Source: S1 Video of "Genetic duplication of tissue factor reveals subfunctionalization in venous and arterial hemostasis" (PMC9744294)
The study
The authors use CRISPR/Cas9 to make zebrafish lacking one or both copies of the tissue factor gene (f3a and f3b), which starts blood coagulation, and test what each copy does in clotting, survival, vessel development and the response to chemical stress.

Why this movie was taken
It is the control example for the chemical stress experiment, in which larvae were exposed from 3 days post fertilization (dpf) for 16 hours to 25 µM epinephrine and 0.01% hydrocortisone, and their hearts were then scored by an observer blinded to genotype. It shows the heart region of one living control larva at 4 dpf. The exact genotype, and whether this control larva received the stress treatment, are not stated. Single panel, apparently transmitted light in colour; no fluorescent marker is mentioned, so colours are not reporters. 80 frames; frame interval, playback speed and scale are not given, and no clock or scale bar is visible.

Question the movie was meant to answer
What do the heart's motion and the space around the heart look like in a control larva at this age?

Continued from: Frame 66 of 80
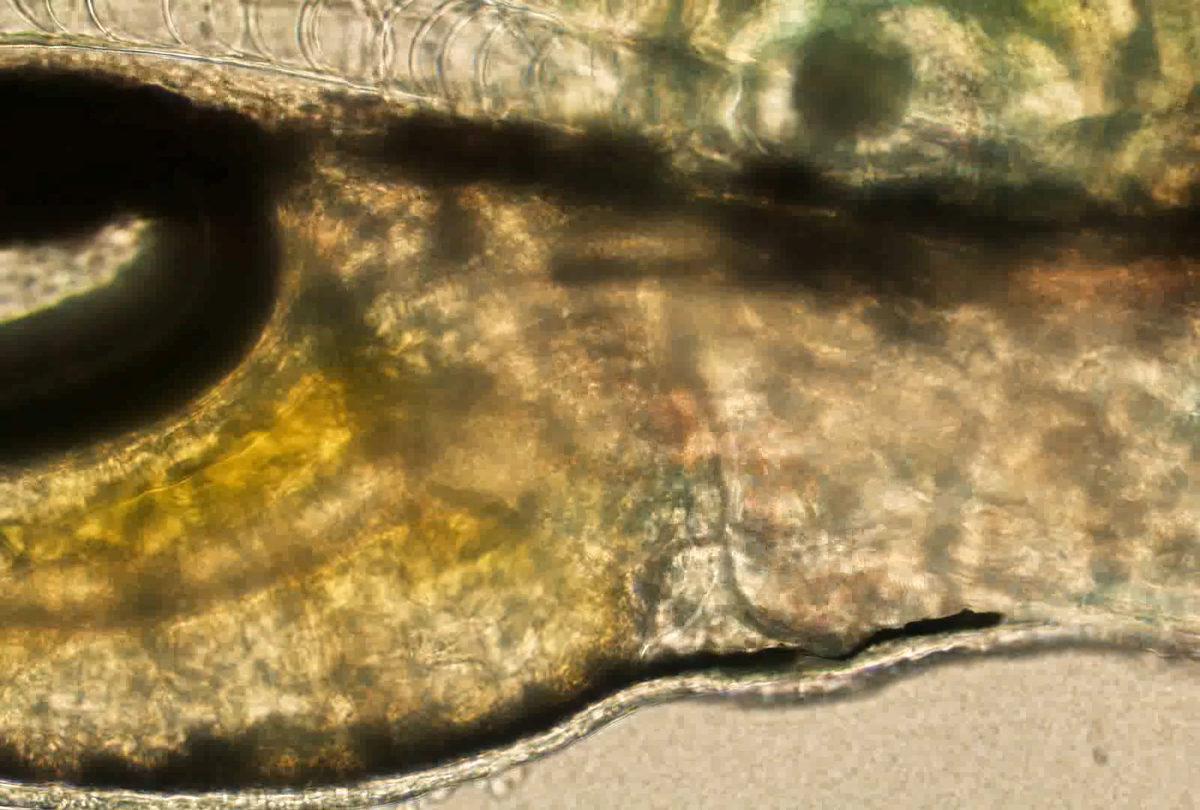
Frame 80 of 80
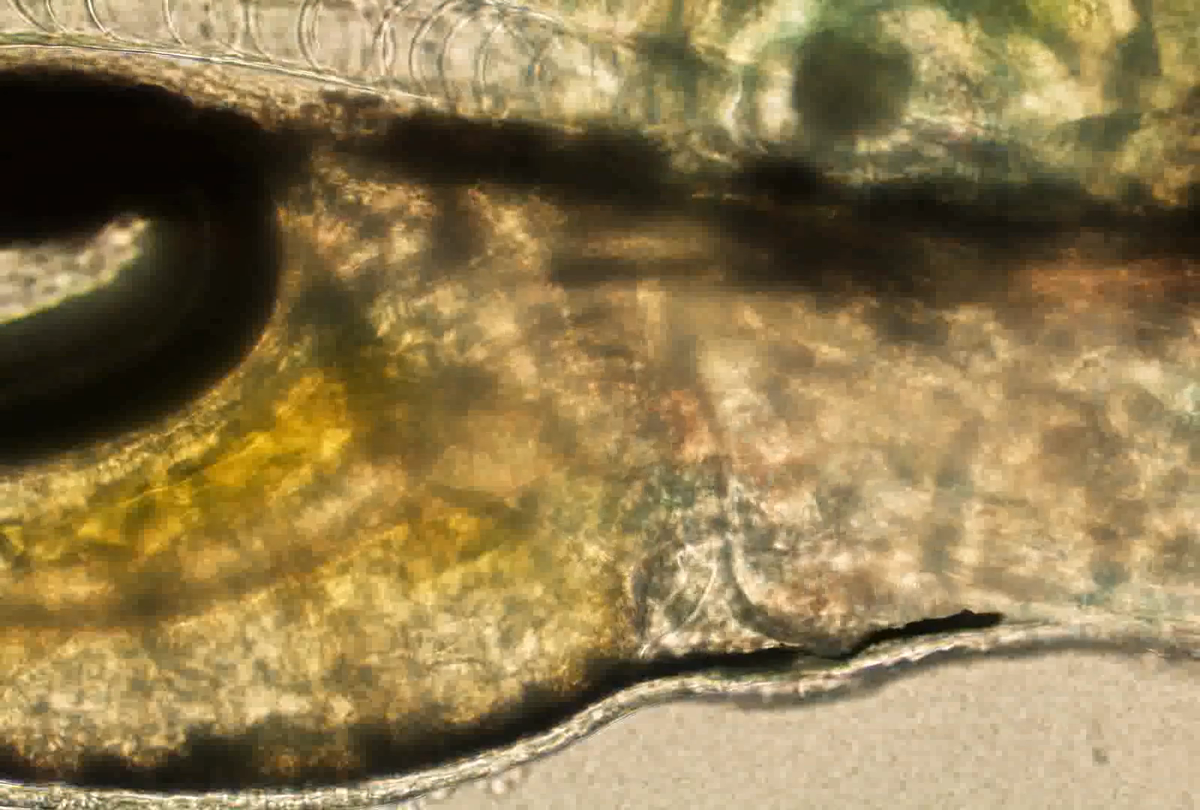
The heart ends the movie still cycling normally, at the switch from ventricular filling to ejection. Over the last beat the atrium regains most of its blood quickly, tops up slowly for about four frames, then empties in about two as the ventricle darkens. The ventricle holds its blood for about three frames and is paling by now, while faint tint has already reappeared at the inflow end of the atrium, much as it did ten frames earlier. Ventricular emptying trails atrial emptying by nearly four tenths of a beat. That hold probably reflects slow conduction through the atrioventricular canal, which lets the ventricle fill before its own myocardium contracts, plus the time each chamber takes to contract.

The inflow patch stays tinted throughout, so venous return looks steady. The roof and membranes of the clear wedge move and recover with the beat, no blood tint builds up there, and the ventral body wall never bulges.

In this control larva, both chambers therefore fill and empty in order, with no visible pericardial oedema, bleeding or persistent pooling. Heart rate, stroke volume and small clots remain unresolved, and without its treatment stated, the larva cannot show by itself whether stress was tolerated.

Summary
The larval heart works as two pumps in series. Venous blood waits at the inflow beside the yolk, enters the atrium, passes to the ventricle and probably leaves toward the gills, although the outflow is not visible. The movie spans about eight beats. In the first, the atrium fills until frame 5, starts contracting at its inflow end around frame 6 and is nearly empty at frame 7. The ventricle is full from frame 7 to 9, and by frame 11 it has ejected while the atrium refills. The order recurs every ten frames, with intervals varying by no more than about 0.2 frame. Pacemaker firing at the inflow and slow atrioventricular conduction probably set this order. The ventral body wall barely moves, and neither chamber stays full of blood. With no frame interval, heart rate is unknown.

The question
In this control larva both chambers beat in a regular, alternating order. The atrium empties as the ventricle fills (frames 6 to 7), then refills as the ventricle ejects (frames 9 to 11), and this continues to frame 80. The space around the heart appears small: the filled ventricle lies close to the ventral body wall, which never bulges. The clear wedge behind the heart, either a rear pericardial recess or a tissue space beside the yolk, changes shape with each beat but gains neither size nor blood tint over the movie. In the study's companion larva with tamponade, by contrast, the sac bulges far ventrally and appears filled with blood. I see no oedema, bleeding or lasting pooling here. The movie answers clearly for rhythm and absence of marked oedema, but only partly for pump strength, because chamber edges are indistinct. Without stated genotype and treatment, it cannot show stress tolerance.

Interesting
First, the roof of the clear wedge lifts by about a sixth of the wedge's height while the atrium is empty, for about four frames of each ten, then sinks as the atrium refills. Atrial emptying may pull this tissue or leave room for it. The movement and its timing are certain, its cause is not; labelling pericardium and myocardium and imaging at high speed would test it.

Second, the atrium begins to regain blood at its inflow end a frame or two before the ventricle pales, in all eight beats. Stored venous blood entering a relaxing atrium therefore probably starts the refilling, and suction by the shrinking ventricle could only add to it. I am fairly sure of the order but not of the forces, since tint is not volume. Tracking labelled erythrocytes, then opening the pericardium, would separate these.

Third, beat intervals vary by no more than about 2% over eight beats, suggesting steady pacemaking with little autonomic variation. The beats are not one clip repeated, because no two carry the same blood pattern, but the recording is short. Longer, timed recordings with adrenergic or muscarinic drugs would test it.

